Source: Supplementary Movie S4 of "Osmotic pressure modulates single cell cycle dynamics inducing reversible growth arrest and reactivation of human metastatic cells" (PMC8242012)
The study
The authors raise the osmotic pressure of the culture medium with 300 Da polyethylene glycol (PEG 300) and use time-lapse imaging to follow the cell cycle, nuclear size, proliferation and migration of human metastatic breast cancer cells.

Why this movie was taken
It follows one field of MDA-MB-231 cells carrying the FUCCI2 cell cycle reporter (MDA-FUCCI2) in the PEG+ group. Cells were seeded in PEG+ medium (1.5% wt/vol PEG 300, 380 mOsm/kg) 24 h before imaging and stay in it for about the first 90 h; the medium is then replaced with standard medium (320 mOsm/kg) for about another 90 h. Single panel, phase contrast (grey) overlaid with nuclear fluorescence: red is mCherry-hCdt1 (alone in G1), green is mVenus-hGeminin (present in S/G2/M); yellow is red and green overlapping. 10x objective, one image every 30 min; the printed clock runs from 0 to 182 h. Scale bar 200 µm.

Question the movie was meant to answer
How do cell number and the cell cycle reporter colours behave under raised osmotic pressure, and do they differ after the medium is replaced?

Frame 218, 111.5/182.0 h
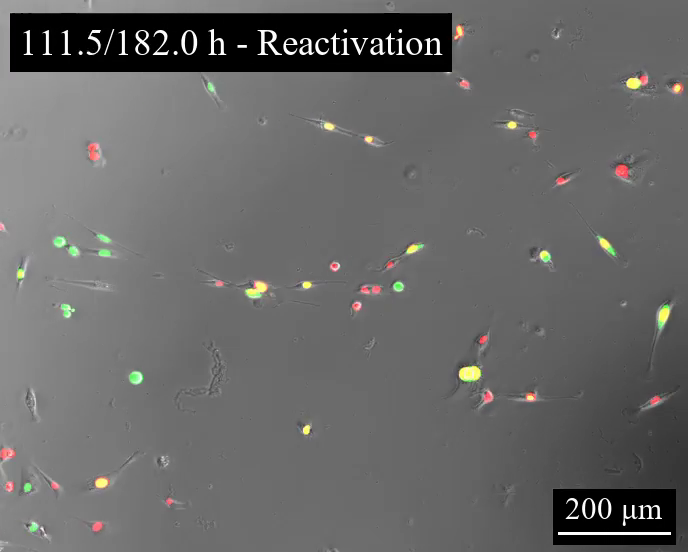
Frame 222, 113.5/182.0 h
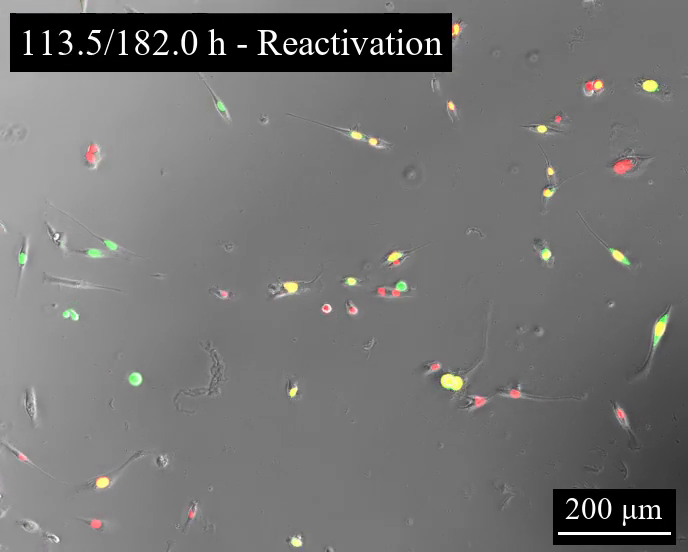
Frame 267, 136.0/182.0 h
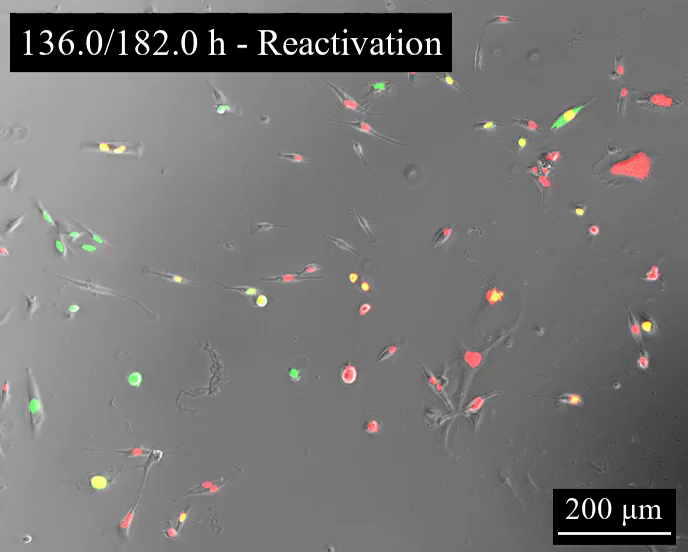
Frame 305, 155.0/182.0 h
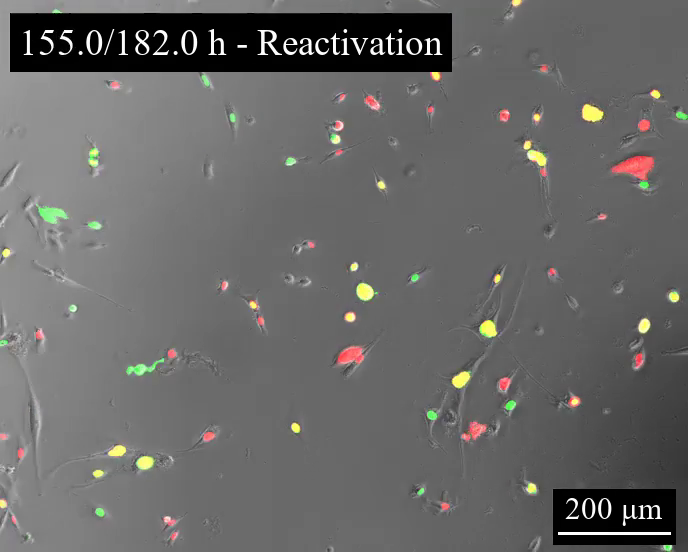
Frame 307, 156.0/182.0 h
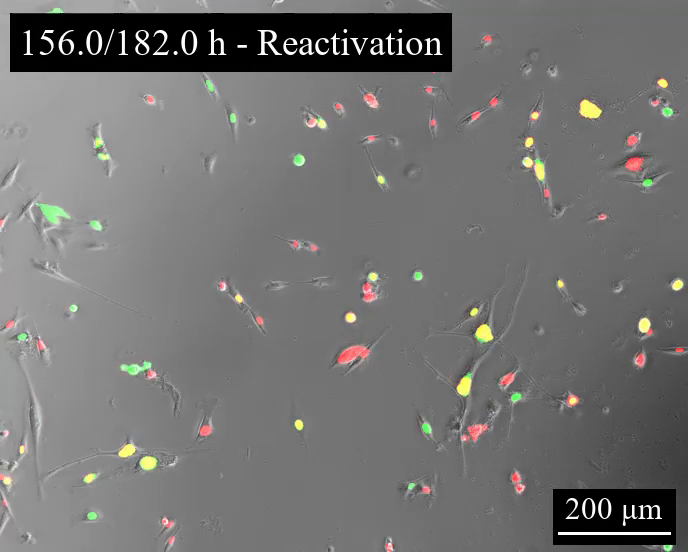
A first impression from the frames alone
One lineage appears to cycle between two separate nuclei and one pooled mitosis, and begins to repeat the pattern a generation later. Seen: a spindle with two adjacent hCdt1 nuclei lies in the cluster at 111-116 h. A two-nucleus figure can probably be followed there through 126, 131.5 and 136 h, when it becomes double-positive. Its halves abut at 147-152 h, form one sphere by 155 h and give two hCdt1-only bodies by 156 h. Those bodies move apart, gain geminin at 172.5 and 173 h, and lie pressed together again as two double-positive nuclei from 177 h to the end. Inference: this favours a binucleate cell, or sisters joined by a persistent bridge, over one-off fusion of strangers. Two nuclei may pool their genomes at each mitosis and then fail abscission again. That would be a stable alternation of binucleation and shared mitosis. Note 12 left fusion open, and the earlier history weakens that reading. The link across the crowded 116-136 h interval is tentative.

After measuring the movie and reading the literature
A two-nucleus cancer cell fails division twice
In one breast cancer lineage, a cell that appears to hold two nuclei copies both together, enters one shared mitosis, and comes out again with two larger nuclei that start the next cycle about half an hour to an hour and a half apart; whether one membrane encloses both was not tested.

A cell that fails to split after mitosis keeps two nuclei in one cytoplasm, and at its next division both join one mitosis. One lineage in this movie seems to do this and fail again. The tests that would settle it are missing: no membrane, midbody or DNA label, no third mitosis, and no scored control lineages.

The first reader's account from 111 h holds. Two red nuclei lie in one spindle-shaped outline. Every frame from 226 to 256 was viewed, and the pair stays together through the crowd. Geminin appears in the nuclei at 135.0 and 135.5 h. The outline merges at 153.5-154.5 h, one round double-positive cell stands at 155.0-155.5 h, and two red-only nuclei follow at 156.0 h. They part to 29 px, gain geminin at 172.5 and about 173.0 h, then return to 12-13 px and stay there. Median mask area before S rises from 72 px at frames 260-264 to 136 px at 337-339. This fits more DNA per nucleus, but spreading and a saturated overlay could do the same.

The pair may be older. A large green cell rounds at 45.5-46 h, and by 51-51.5 h a flat cell with two small red nuclei is there, which can be followed to 111 h. That favours an earlier failed cytokinesis over fusion. However, nuclei are invisible at frames 93-99 and unresolved at 207-214. If right, the lineage spent about 88 h in its first G1, 20 h in S/G2/M and 16.5 h in the next G1. A long G1 under PEG and recovery on release are the paper's own result.

Other evidence cuts against the reading. The 29 px separation, and an elongated body between the nuclei at 337-339, leave room for two sisters in contact. Synchrony has no sister-pair control. The only other binucleate cell examined entered S jointly but then seems to have divided, so 0 of 1 repeats the second failure. Two failures at most in one lineage are not a stable alternation, and nothing links them to osmotic pressure.

The parts of the paper read, with Figures 5 and 6 and the supplement, do not mention this. Failed cytokinesis followed by later mitosis in polyploid cancer cells is known. This is one unreported example of a known kind.

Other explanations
1. Two sisters after 156 h, fully separate or joined by a bridge, that remain in contact (about 0.22). For: 29 px separation, the phase body between them, no membrane label. Against: close S entry and later re-apposition; but synchrony has no sister-pair control, so it weighs little.
2. Fusion of two cells before 111 h (about 0.1). Against: the pair seems traceable to 100-101, after a mitosis at about 91. For: the gap at 93-99 and the unresolved frames 207-214. This rival would remove the first failure and leave the 155.5 h one.
3. Tracking swap or chance overlap from 111 h on (about 0.03). Against: frame-by-frame views of 226-256 and joint S entry, rounding and exit.
4. Display artefact: thresholded colour can shift onsets by some frames but does not make the phase-bright single sphere.
Rivals 1 and 2 concern different stages and are not exclusive.

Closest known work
PMC6721694 (opened, passages around 'cytokinesis failure') is the nearest opened paper: long-term live imaging of heated MGC-803 and MCF-7 cancer cells, where polyploid cells arise by slippage, cytokinesis failure and fusion and their next divisions are followed. Same: polyploid cancer cells from failed cytokinesis followed into a later mitosis. Differs: heat, multipolar divisions. Left as new: only a single FUCCI lineage in MDA-MB-231 with apparently two consecutive failures across osmotic stress and release.
Not opened, abstracts only: PMC5355243 (asbestos, binucleate intermediates with bipolar or multipolar mitoses); PMC4751386 (Fucci imaging of incomplete cytokinesis in osteoclasts); PMC11090133 (late cytokinetic regression in human hepatocytes).

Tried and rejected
Tracking swap at 116-136 h: rejected by frame-by-frame views. Repeated last frame: rejected. Fusion of strangers: weakened, not excluded. Stable alternation: not supported; the other binucleate cell seems to have divided, though a bright round cell overlaps it. Automatic tracking jumped to other objects or merged nuclei at about 223-258 and 328-336; those values and the script medians that include them are dropped. Osmotic cause: not tested.

